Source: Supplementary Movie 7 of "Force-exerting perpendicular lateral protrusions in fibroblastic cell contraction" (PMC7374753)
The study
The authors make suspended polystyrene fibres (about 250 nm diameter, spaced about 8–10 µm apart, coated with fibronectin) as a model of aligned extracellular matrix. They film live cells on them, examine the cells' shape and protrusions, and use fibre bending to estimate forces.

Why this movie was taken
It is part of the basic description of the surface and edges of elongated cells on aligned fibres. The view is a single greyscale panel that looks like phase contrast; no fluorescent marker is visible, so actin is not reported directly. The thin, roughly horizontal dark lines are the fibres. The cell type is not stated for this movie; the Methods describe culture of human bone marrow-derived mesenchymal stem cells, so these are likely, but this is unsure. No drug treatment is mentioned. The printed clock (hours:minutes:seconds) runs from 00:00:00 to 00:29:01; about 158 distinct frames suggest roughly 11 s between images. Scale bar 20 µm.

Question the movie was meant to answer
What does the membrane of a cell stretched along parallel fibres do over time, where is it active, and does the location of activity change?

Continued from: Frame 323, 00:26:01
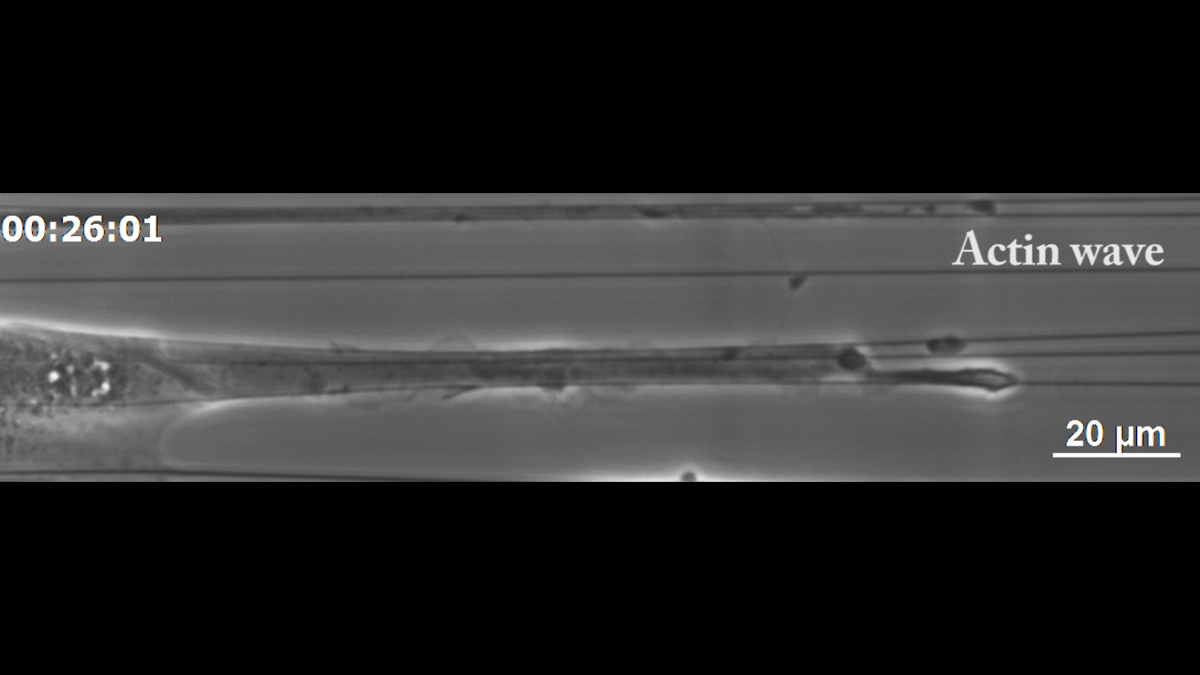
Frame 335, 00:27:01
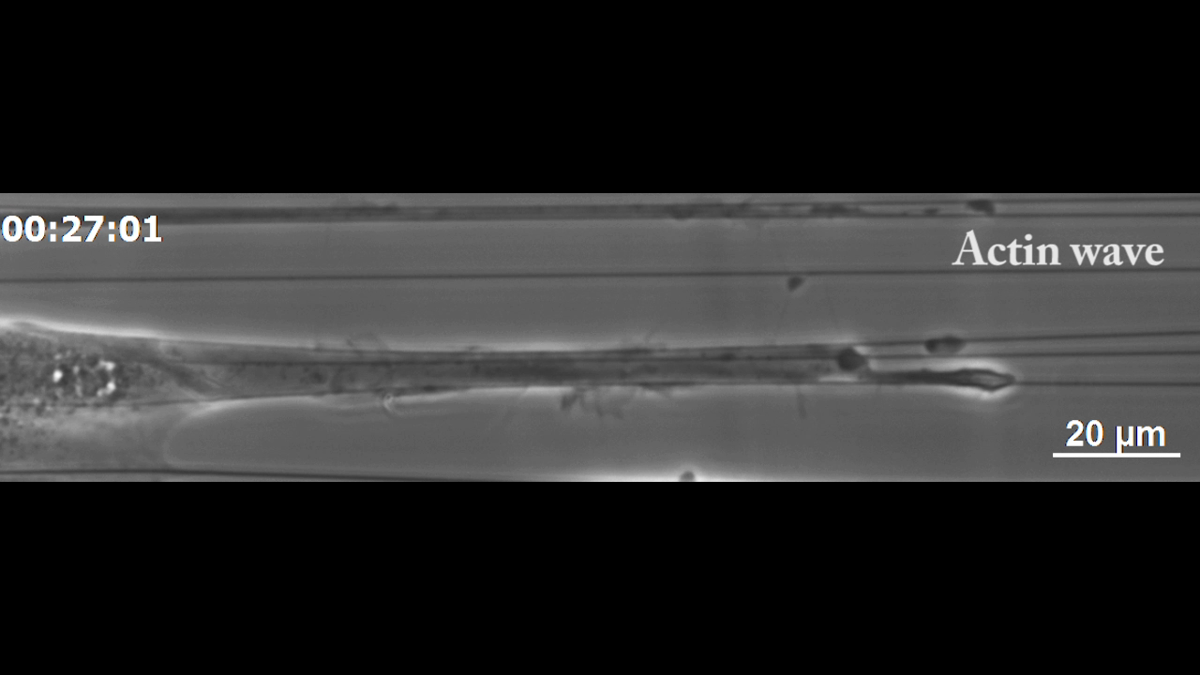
The cell now expands the front of its second burst on both flanks, and it does so further toward the tip. The dense lump on the lower edge is gone. In its place a ribbed sheet about 10 µm long hangs up to 5 µm into the gap, its centre shifted roughly 5 µm tipward. Opposite its leading side, the upper edge darkens and raises a small veil and curved spike, about 3 µm high. This suggests that packed membrane and actin were redeployed around the process, although fresh growth within the minute remains possible.

The third burst does not hold as one front: its oblique rib and opposing veil have gone, while a small curled loop below and spikes above stand about 10–15 µm bodyward. The rib's membrane could instead have merged with the forward sheet.

A thin spike about 4 µm long now descends behind the knot, and a faint new thread rises on the upper side nearby, so the cell briefly probes both gaps there. The slot beside the knot keeps its length. The lower arm's tip creeps back another half micrometre, so its grip is slowly yielding.

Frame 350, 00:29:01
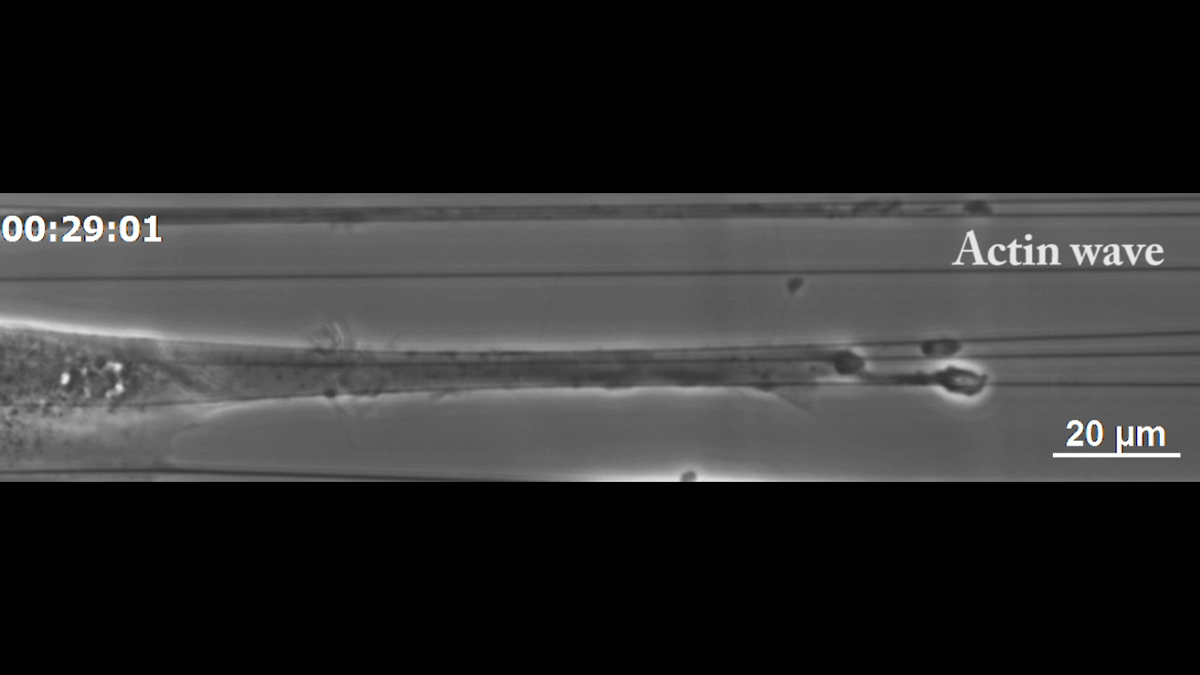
The cell ends its stall by pulling in the lower arm, while its second burst moves quickly toward the tip. The arm's tip slips back about 1 µm by 00:28:00 as its end swells slightly, then retracts 3–4 µm within a minute and rounds into a thick, haloed bulb. Outer adhesions probably yielded slowly and then gave way under actomyosin tension, gathering cytoplasm and membrane at the end; the shaft behind it stays attached.

By 00:28:00 the ribbed lower sheet gives way to a dense band with a small fringe about 17 µm tipward. A minute later the band disperses and a thin, sloping sheet about 3 µm deep appears some 14 µm further on, close behind the knot. Two successive steps favour a travelling ruffle after its earlier pause, though collapse and regrowth remain possible.

Bodyward, oblique folds crossing the process become a fan-like upper veil about 4 µm high opposite a lower knot, again suggesting wrapping. This burst shows no tipward gain, so activity shifts along the process repeatedly but unevenly. The body's granules keep moving tipward as the arm comes in, so the cell is shortening from both ends of the process.

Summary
An elongated cell, probably a mesenchymal stem cell, holds itself along fibronectin-coated fibres through adhesions under actomyosin tension, while thin membrane sheets, presumably actin-driven, repeatedly open and fold back along its process. From 00:01:01 to 00:06:00 these ruffles alternate between flanks at mid-process. Activity then spreads tipward and reaches the end by about 00:11:01, while the blunt tip draws back. The end now splits, sending one arm quickly along the lower fibre (about 13 µm from 00:12:01 to 00:14:01) and a weaker one along the upper fibre, which becomes an isolated clump. While the end stalls, a second set of ruffles shifts tipward from 00:15:01 to 00:20:01, then folds in, leaving a twine across the gap. A third starts near the body by 00:20:01, pauses around 00:25:00 and nears the knot at 00:29:01. The lower arm slips back slowly from about 00:23:01 and retracts 3–4 µm in the last minute, leaving almost no net tip advance.

The body does advance. Its granules move tipward at about 0.8 µm/min from 00:07:01, and its web, nearly still until 00:10:00, follows.

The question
The movie answers this mostly. The membrane is active mainly along the flanks of the process, with intermittent extension and retraction at the end. Sheets reach roughly 3–9 µm into the gaps, then collapse against the fibres or cell. Their location changes in a consistent direction: three successive sets of ruffles shift tipward by roughly 7–11 µm/min, with no comparable bodyward set, though with pauses and backward steps. Paired flank sheets and oblique folds suggest wrapping, in line with the authors' description of ruffles spiralling about the fibre axis. In myoblasts on a single suspended fibre, a ruffle made nearly one turn in about 350 s, and turns ran in both senses (PMC10497540). Here one view per minute and a single projection cannot fix a sense of rotation or exclude collapse and regrowth, and phase contrast does not report actin.

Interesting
1. The body advances without the tip. Its web moves about 15 µm tipward, almost all after 00:10:00, and its granules about 18 µm, while the texture of the process hardly moves. The process may be a track along which the body is pulled. The displacement is clear, its cause is not. Test by tracking the nucleus with myosin II inhibited.

2. Ruffles may feed the end. The first set reaches the tip just before both arms grow (00:12:01–00:14:01); the second folds in short of it, and the end stays stalled. One success and one failure are only suggestive, and the two arms also fare differently, so local adhesion may matter. Image labelled paxillin, actin and membrane, and vary fibronectin on individual fibres.

3. Ruffles leave threads across the gap. The strand at 00:07:01 beads up and is drawn back to the process by 00:14:01. The twine from 00:21:01 keeps its node on the bare fibre, and faint segments remain on both sides almost to the end, so the node is probably not shed. The upper clump looks isolated, yet it slides about 2 µm bodyward with the knot from 00:16:00 to 00:29:01 at a nearly constant distance, which suggests a hidden link. Confidence is high in the twine's persistence, moderate in the clump's coupling. Test with a membrane label and photobleaching or cutting between clump and knot.

